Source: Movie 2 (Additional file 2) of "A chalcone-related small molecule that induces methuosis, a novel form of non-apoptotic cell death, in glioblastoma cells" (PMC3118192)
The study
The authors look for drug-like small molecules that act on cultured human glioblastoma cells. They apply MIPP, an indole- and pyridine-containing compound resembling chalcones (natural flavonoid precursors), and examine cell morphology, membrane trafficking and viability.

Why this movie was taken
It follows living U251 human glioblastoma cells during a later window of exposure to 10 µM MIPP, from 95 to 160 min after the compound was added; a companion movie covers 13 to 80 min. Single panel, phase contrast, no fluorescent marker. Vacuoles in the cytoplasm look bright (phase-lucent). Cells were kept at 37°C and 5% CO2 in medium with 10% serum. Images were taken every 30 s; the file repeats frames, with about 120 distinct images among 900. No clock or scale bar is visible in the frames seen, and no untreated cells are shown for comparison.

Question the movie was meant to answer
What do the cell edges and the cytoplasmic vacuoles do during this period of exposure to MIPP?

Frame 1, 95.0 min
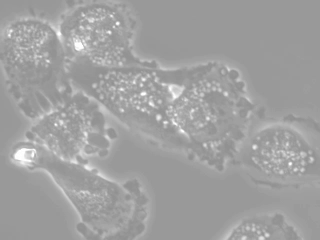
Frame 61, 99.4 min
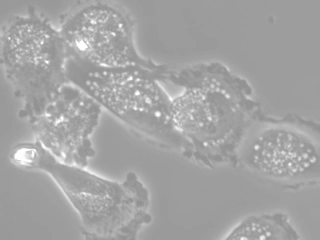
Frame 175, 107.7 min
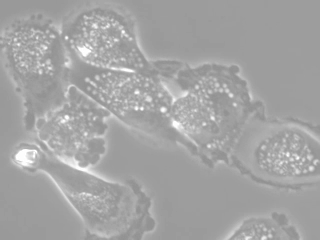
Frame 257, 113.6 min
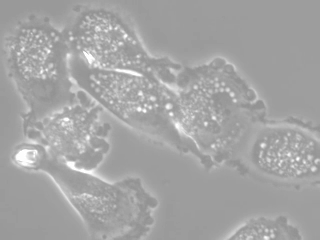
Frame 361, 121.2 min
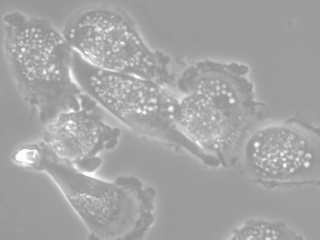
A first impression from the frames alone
An angular, highly refractile body travels with the upper cell and changes apparent shape through the movie. The notes never mention this structure. Seen: at 95 min the upper cell holds a body far brighter than any vacuole, roughly four-sided, with a straight dark line along one side. From about 113 to 130 min it appears as a narrow wedge with parallel inner lines. By 133-136 min it is an outlined lozenge, and from about 145 min a compact bright spot near the middle of the joined mass. Its straight edges and inner lines differ from the round, fluid-looking vacuoles. Inference: a tumbling solid would change its projected outline this way. It could be a crystal (compound precipitate or lipid), ingested debris, or a particle lying on the cell. A pocket of medium or a membrane fold would also look bright. If solid and internal, it would be cargo that is neither cleared nor dissolved, and a natural marker of which cytoplasm ends up where when the two cells join.

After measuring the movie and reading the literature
A turning, flake-like bright body in one cell
In one drug-treated glioblastoma cell, a very bright straight-edged body narrows and reopens as the cell moves, as a small solid flake would when turning; it is probably ordinary culture debris, because a similar fragment also appears in a drug-free picture from the same paper.

First, what could not be shown. Phase contrast alone cannot tell whether the body is inside, on or under the cell, or what it is made of, and no z-stack, membrane dye or polarised image exists. The one formal rigidity test failed: image correlation under rotation gave 0.52-0.91 for the body at 5-10 min, overlapping vacuole patches (0.42-0.88 at 5 min). Everything below rests on one body in one cell.

The observation itself holds. A very bright, straight-edged body is visible in all 120 distinct images. A second refractile object stays at the same pixel, so stage drift is not the cause. The body's smoothed peak is the brightest thing among the local vacuoles in 6 of 7 sampled images; the exception is 127.7 min.

The informative stretch is 104-134 min. A four-sided patch of about 12.9 x 9.9 px narrows to 14.7 x 5.3 px, becomes two or three straight lines meeting at a tip, and reopens as a lozenge. A plate turning edge-on and back would look like this. To 128 min it moves with 3 of 3 sampled upper-cell patches and against 2 of 2 elongated-cell patches; afterwards it moves farther than the upper-cell patches. The bright border slit is a separate structure beside it, and disappears while the body persists.

Some measurements go the other way. Its length drops to about 9 px at 133-138 min, so a rigid plate needs a second axis of rotation. The fluid slit also kept its length, 31-33 px, for about five minutes. A Baf-A panel shows a ribbed bright pocket between cells. The link through 140-150 min is crowded. I therefore put a solid at about 75% and a pocket or fold at about 20%.

If solid, ordinary debris is the simplest source. Another straight-edged refractile object lies fixed in the field, and a striated fragment lies outside cells in the DMSO panel of Fig S4A. No comparable body was seen at the six places enlarged in Movie 1. Drug crystals from DMSO stocks are documented for glabridin (PMC12143567), so a MIPP crystal is possible, but nothing here favours it.

The paper does not mention the body. The first reader's description is right; "tumbling solid" is likely; "internal cargo" and a link to the compound are untested. Whether the two cells truly joined, which its use as a marker would need, was not tested either.

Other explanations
1) Pocket of medium, membrane fold or retraction fibres at the border (about 20%). For: cell gaps saturate too; the body starts near a border and its fan lies parallel to it; a Baf-A panel shows a ribbed bright pocket; the border slit held 31-33 x 4 px at +60 for about 5 min, so constant length alone does not exclude fluid; one fluid shape narrowing would also lengthen slightly. Against: slit and body are seen as separate structures side by side at 117-124 min; the body persists among the vacuoles after the slit has gone; the triangular gap changes erratically (13-29 px long at +40; broken pieces of 7-16 px at +60). The +40 figures are not at the body's threshold.
2) MIPP crystal (about 9% overall). For: compound diluted from a 5 mg/ml DMSO stock; crystals from DMSO stocks are known for another compound. Against: one carried body in the field, none at the places checked in Movie 1, none noticed in the MIPP stills viewed, and a fragment in DMSO.
3) Distorted or fused vacuole (about 4%). Against: straight edges and internal lines.
4) Focus, drift or repeated-frame artefact (about 1%): fixed object steady; repeats removed.
Separate question: different objects before and after 140-150 min (about 15%); this would shorten the track but leave the 104-134 min change intact.

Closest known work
Nearest opened: PMC12143567 (glabridin; passages read): crystals form when a DMSO stock meets medium and are reported not to enter cells. Same: the crystal-rival mechanism. Different: compound, and chemical identity is not known here.
PMC5811454 (clofazimine crystal-like drug inclusions; passages read): intracellular drug crystals in macrophages; different compound, cell type and level of proof.
PMC3118192 (source; passages and figures): same movie, body not mentioned.
PMC6335761 (MOMIPP; keyword search only): no passage on crystals or insolubility.
PMC5638882 (rotating gold nanorod cargo) and PMC7870900 (micrometre iron oxide particles taken up by glioma cells): abstracts only; engineered particles.
Left as new: only the record of one unidentified flake-like body in one cell of this movie.

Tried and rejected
Rigidity by image correlation with rotation: failed to separate the body from vacuoles. Patch tracking over 119 steps: lost the body forward and in reverse, held the fixed object; peak-following and montages used instead. First Movie 1 screen at background +85 was invalid because it exceeds saturation there; repeated at 245 grey levels, recovering both known objects in the main movie. It gave 357 tracks in Movie 1, of which 12 were listed and six positions enlarged, so small or brief fragments could be missed. Constant length as sole proof of a solid: rejected, because the fluid slit also held its length for minutes.

